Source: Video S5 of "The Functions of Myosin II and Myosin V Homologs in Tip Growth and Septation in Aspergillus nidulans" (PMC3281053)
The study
The authors delete, or tag with fluorescent proteins, two myosin genes of the filamentous fungus Aspergillus nidulans, myoB (myosin II) and myoE (myosin V), and film living hyphae to learn what each does in growth and septation.

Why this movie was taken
It is part of testing whether the distribution of MyoE depends on actin filaments. The hypha expresses MyoE-GFP (shown in greyscale, single channel), the only copy of MyoE, under its own promoter. Cytochalasin A, dissolved in DMSO, is added after time point 6 to a final 1 µg/ml, a dose that depolymerises filamentous actin; a separate movie shows DMSO alone. The Spitzenkörper is an organelle at the hyphal apex through which vesicles for tip growth pass. Each frame is a projection of a Z-series stack. There are 11 frames, 2 min apart, except 3 min 28 s when the drug was added (frames 6 to 7) and 1 min 23 s between frames 8 and 9; total 20 min 51 s. No clock or scale bar is shown.

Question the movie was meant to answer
Where is MyoE-GFP in the hypha before and after cytochalasin A is added, and does its distribution change?

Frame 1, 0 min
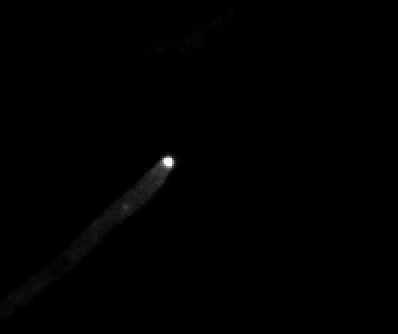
This hypha grows only at its tip, where secretory vesicles deliver membrane and wall-building enzymes. In filamentous fungi, microtubule motors generally carry vesicles over long distances toward the apex, and class V myosins, walking along actin cables nucleated by formins near the tip, are thought to gather them in the Spitzenkörper, from which they go on to fuse with the apical membrane. MyoE is that myosin V, and because MyoE-GFP is the only copy, the signal reports the whole MyoE pool.

Before the drug, the hypha holds MyoE strongly concentrated at its extreme apex, in one compact spot where the Spitzenkörper should be. The cytoplasm behind carries only a dim, diffuse pool, somewhat stronger near the tip, plus one faint subapical punctum of unknown identity, perhaps a motor cluster on cargo. Such a steep accumulation suggests that MyoE is being delivered or retained at the tip faster than it disperses, as in a polarised, probably growing hypha, though one frame cannot show growth. The spot is saturated, so its true enrichment is underestimated.

Cytochalasin A will test whether actin filaments maintain this focus: if MyoE needs these tracks to reach or stay at the apex, the spot should disperse once they depolymerise.

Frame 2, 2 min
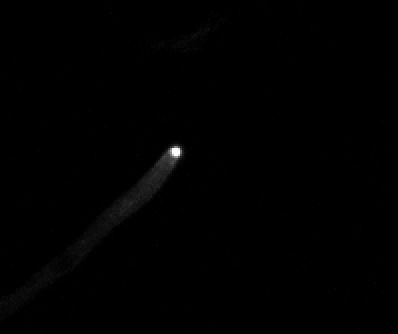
The hypha is growing: over these two minutes its apex advances by roughly half a hyphal width and veers slightly, while the older part behind stays in place. This supports tip extension rather than drift of the whole cell, and confirms the growth that the first frame could only suggest.

MyoE travels with the advancing apex and remains a single compact focus. To hold that position, the Spitzenkörper must keep moving forward with the tip, so the motor pool is probably renewed continuously by MyoE walking along actin cables toward the apex, balanced by loss back to the cytoplasm. Retention of the same molecules within a moving Spitzenkörper would look the same here, and saturation hides any modest change in amount.

The subapical punctum is no longer distinct. It may have moved or dispersed between frames, so it was not a lasting MyoE site comparable to the apex. The dim cytoplasmic pool is essentially unchanged.

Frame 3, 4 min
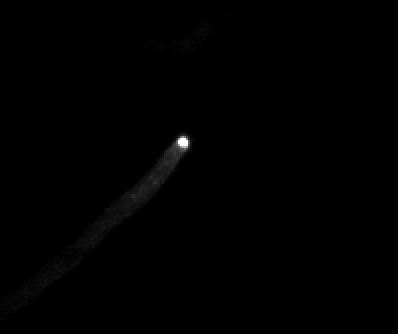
The hypha keeps extending at a steady pace: its apex again advances by about half a hyphal width while the flanks behind hold their position, as expected if new wall is added only at the tip. MyoE stays in one compact focus at the front of the advancing apex. Two successive intervals of growth without loss or splitting of the focus suggest that the Spitzenkörper is stable, with motor supply and loss roughly balanced. The focus is no broader than at the start, although saturation would hide a modest change in the amount of MyoE.

A couple of faint puncta now stand out from the subapical cytoplasm, barely above its graininess. They could be small groups of MyoE on vesicles or other cargo, but 2 min sampling is too sparse to link them to earlier spots or to show transport. Nearly all concentrated MyoE remains apical, giving a consistent pre-drug baseline.

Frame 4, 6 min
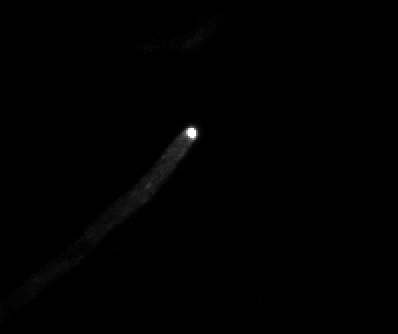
The hypha keeps extending at its established pace. Its apex moves forward by a little over half a hyphal width, almost straight along its axis, and MyoE advances with it as the same compact focus. Over three successive intervals the Spitzenkörper has therefore stayed at the growing front without shedding a visible trail of MyoE, which fits ongoing recruitment or retention at the tip, probably along actin cables.

The cytoplasm also moves forward behind the tip. A short MyoE-poor stretch about seven hyphal widths back has advanced at each interval almost as far as the apex, so its distance from the tip hardly changes. It is probably a nucleus that excludes the motor and migrates with the growing tip, though a vacuole would look similar.

The subapical cytoplasm again contains faint puncta, one well behind the tip and a weaker one at the flank, but neither matches the earlier positions. They could be short-lived or mobile MyoE clusters on cargo; the sampling cannot tell which. The dim cytoplasmic pool is otherwise unchanged, so this untreated hypha is still in its growing, polarised steady state.

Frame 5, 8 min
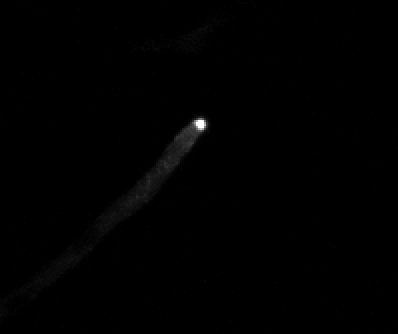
The hypha is still untreated and keeps extending at its earlier pace: the apex gains a little over half a hyphal width while the older flanks stay put. MyoE moves forward with it as the same single, compact focus, so over four intervals the Spitzenkörper has tracked the growing tip without splitting or dispersing. The growth axis is curving only slightly. In other fungi, an off-centre Spitzenkörper steers growth by biasing where vesicles are delivered, but here any offset of the focus from the midline of the dome is too small to resolve, so the movie does not show whether it leads the curve.

Several faint puncta, one slightly elongated, lie a few hyphal widths behind the tip. They may be MyoE clusters on cargo. One is close to the brighter punctum seen at 6 min, but its identity cannot be followed across 2 min. They barely exceed the cytoplasmic graininess, so they do not show a real redistribution away from the apex.

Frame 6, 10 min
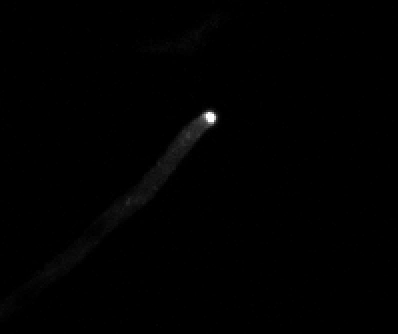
The hypha has kept extending at its established pace up to the last time point before cytochalasin A. Its apex gains a little over half a hyphal width and its heading turns by about 10 degrees, continuing the slight curve of the last intervals. MyoE turns with the apex as one compact focus. Whether the Spitzenkörper steers this turn or follows a shifted growth site cannot be told, because no offset of the focus could be resolved beforehand.

Over five intervals the focus has tracked the tip through straight and curved growth, so any dispersal after drug addition would stand out against a stable baseline. The MyoE-poor stretch, probably a nucleus, still keeps its place seven to eight hyphal widths behind the tip: over the 10 min it has advanced nearly two and a half hyphal widths, against nearly three for the apex.

The subapical cytoplasm holds a few faint puncta, one about one and a half hyphal widths behind the tip and another much farther back. They do not match the 8 min positions, so they are probably mobile or short-lived MyoE clusters, though direction of movement cannot be read. The dim cytoplasmic pool is essentially unchanged.

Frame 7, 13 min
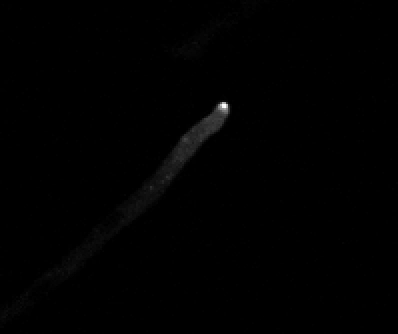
The MyoE focus is starting to come apart in this first frame after cytochalasin A, which entered at an unknown moment during the 3 min 28 s gap. The apical focus is smaller and dimmer, with far less of it saturated. The cytoplasm behind it has brightened by up to about half over roughly four hyphal widths, fading rearward. A weaker focus alone would prove little, because in the study's DMSO movie the focus also shrinks when solvent is added, then persists; but there the cytoplasm gains only slightly next to the tip and dims farther back. Loss at the apex with this wider gain points to MyoE escaping the Spitzenkörper, which bleaching would not produce. As actin cables depolymerise, motors probably disperse faster than they are resupplied. The remaining focus may reflect surviving filaments or slow release.

The hypha grew during at least part of the gap: a new, narrower apex with MyoE at its front stands ahead of a shoulder. It points away from the curve the tip was following at 10 min, so the growth site has moved to the other side of the tip. Perhaps the Spitzenkörper was displaced as its actin weakened, but drug addition also pushed the shaft sideways, so mechanical disturbance is possible and growth rate cannot be read.

Faint subapical puncta persist, no more prominent than before.

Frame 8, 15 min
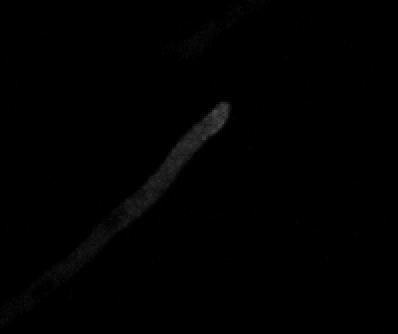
MyoE has left the apex completely: within two minutes the remaining Spitzenkörper focus has disappeared, leaving only diffuse signal at the tip. The subapical pool now extends farther back, with a shallower rearward gradient, as expected if released MyoE spreads through the cytoplasm, probably by diffusion. The hypha's edges remain sharp in this Z-projection, so defocus is an unlikely explanation. Stable anchoring without filaments now looks unlikely; the focus at 13 min was probably an intermediate stage while the last apical actin was being lost.

The apex has not measurably advanced, whereas before the drug it gained about half a hyphal width per interval. Tip extension has therefore stalled or slowed sharply, probably because vesicles are no longer focused for delivery. The distinct subapical puncta have also faded, though they were always fleeting. Slightly brighter patches along the flanks near the tip may be residual cortical MyoE, but barely exceed the graininess.

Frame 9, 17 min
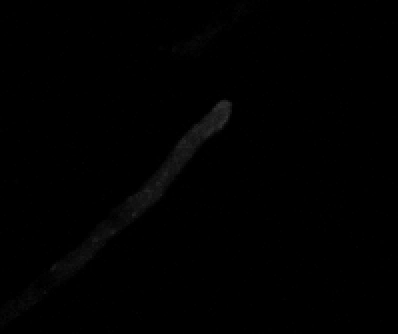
MyoE has not returned to the apex: over this shorter interval of about 1 min 23 s no focus re-forms at the tip, only diffuse signal slightly stronger in the apical region. The front of the hypha has dimmed by about 30% over some four hyphal widths, while the far rear is unchanged. Since the rear shows no matching gain and about a fifth of the hypha's total signal is lost at once, most of this dimming is probably a change of focus or illumination; it should not be read as fast rearward spread of MyoE.

The apex moves forward barely, within the slight shift of the shaft, so tip extension remains stalled or very slow. This is consistent with secretion no longer being focused there.

Several small puncta now stand out far behind the tip, some along the flanks, where the cytoplasm was smoother at 15 min. They may be MyoE clusters on cargo or on remaining actin, but similar fleeting spots existed before the drug, so they are not yet a drug effect. The flanks near the tip have dimmed along with everything else but remain at least as bright as the centre, most clearly on the outer side of the bend, whereas the thinner edge of an evenly filled hypha should look dimmer. A little residual cortical MyoE therefore remains possible.

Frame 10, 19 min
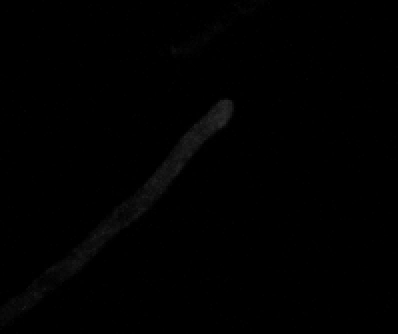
The hypha stays in its drug-altered state: over another two minutes MyoE does not rebuild an apical focus. It remains diffuse through the cytoplasm, only slightly stronger near the tip and fading gradually rearward. The loss of the Spitzenkörper focus therefore looks sustained while cytochalasin is present, probably because MyoE lacks the actin cables it needs to concentrate there. The weak remaining gradient could be incomplete mixing, or simply more cytoplasm in focus near the tip.

The puncta seen far behind the tip at 17 min have mostly gone, leaving a smoother cytoplasm with one or two faint specks. They were therefore not lasting drug-induced MyoE aggregates, nor a new site that captured the motor released from the apex.

The apex shifts forward by only a small fraction of a hyphal width, so extension remains nearly arrested. The hypha just behind the apex is now about a tenth wider than the shaft, having broadened gradually since 13 min. This slight swelling suggests that some wall is still being added, over a wider surface rather than at the apex. Meanwhile the MyoE-poor stretches farther back, probably nuclei, keep moving forward, so transport inside the hypha has not stopped with the tip.

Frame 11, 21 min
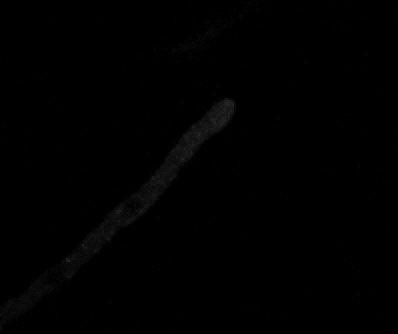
MyoE stays dispersed to the end of the movie: the apex has no focus a little over 7 min after the first post-drug frame, and the cytoplasm keeps only a slight excess of signal toward the tip. The apex has barely moved, so extension remains nearly arrested, as expected if vesicles are no longer gathered for delivery. The slight swelling behind the apex persists.

The MyoE-poor stretches have kept advancing. The front one, now a clear oval, and a second one behind it have each moved forward by about one hyphal width since 15 min, close to the front one's speed before the drug, while the tip gained only about a fifth of a width. The front one is thus closing on the stalled apex. Their regular spacing suggests nuclei, though vacuoles remain possible. If so, nuclear migration continues without filamentous actin, in line with reports that in filamentous fungi nuclei are distributed by dynein with little effect of actin (PMC6065395).

A few small puncta reappear, mostly toward the rear; being as faint and fleeting as those before the drug, they are not a new MyoE destination.

Overall, MyoE went from one stable apical focus to diffuse cytoplasm after cytochalasin A. The study's DMSO movie keeps its focus, so solvent alone does not explain this, and latrunculin A likewise diminishes the apical myosin V of this species (PMC3237463). Whether the loss is reversible was not tested here.

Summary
This hypha extends only at its apex. Vesicles bearing membrane and wall-building enzymes are thought to collect in the Spitzenkörper, helped by myosin V moving along actin cables. From 0 to 10 min, MyoE sits in one compact, saturated apical focus, with a dim cytoplasmic pool and fleeting puncta behind. The tip advances by a little over half a hyphal width every 2 min, and the focus travels with it through straight and curved growth, probably through a balance of motor arrival, retention and loss. A MyoE-poor stretch, probably a nucleus, follows seven to eight hyphal widths behind.

Cytochalasin A enters between 10 and 13 min. At 13 min the focus is smaller and dimmer while the cytoplasm behind it is brighter, as if MyoE is escaping from the Spitzenkörper, and the apex has turned against its earlier curve. By 15 min the focus is gone. The released pool leaves a shallow gradient, and no focus re-forms by 21 min; an abrupt dimming at 17 min is probably mostly an imaging change. From 15 min tip extension falls to roughly an eighth of its earlier rate, probably because secretion is no longer focused at the apex, and the hypha just behind the apex widens by about a tenth.

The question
Before the drug (0 to 10 min), MyoE-GFP is concentrated in a single spot at the apex, where the Spitzenkörper should lie, with little elsewhere. After cytochalasin A its distribution changes: the focus is shrinking at 13 min and absent from 15 to 21 min, leaving MyoE diffuse in the cytoplasm with only a slight apical excess and no new lasting site. The movie answers where MyoE is, and whether it changes, clearly for this one hypha. In the study's DMSO movie the focus weakens when solvent is added but persists and recovers, and the tip keeps growing, so solvent alone does not explain the loss. Latrunculin A also diminishes the apical myosin V of this species (PMC3237463), which supports actin dependence. Still, actin is not labelled here, each condition is one hypha, and the onset falls in an unfilmed gap. Loss of growth could also contribute.

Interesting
First, the focus disperses in stages: partly at 13 min, with MyoE enriched behind it, then completely by 15 min. MyoE may be held by surviving apical actin or released slowly from vesicles. I am fairly sure of the sequence, unsure of the cause. Faster imaging with labelled actin and a vesicle marker, plus FRAP of the untreated focus, would separate these.

Second, extension nearly stops while the region just behind the apex swells slightly. Some secretion may continue but spread over the tip surface, as reported for latrunculin B, where tips swell because microtubules still supply vesicles (PMC12422587). I am confident of the slowing, moderately so of the small swelling, and less of the mechanism. Imaging chitin synthase and new wall, for longer and against DMSO, would test this.

Third, the MyoE-poor stretches keep moving forward at about their earlier speed after the tip stalls, so the front one closes on the apex. If they are nuclei, their migration depends neither on filamentous actin nor on tip extension. I am confident of the movement, less of the identity. A histone marker, with and without microtubule depolymerisation, would settle it.

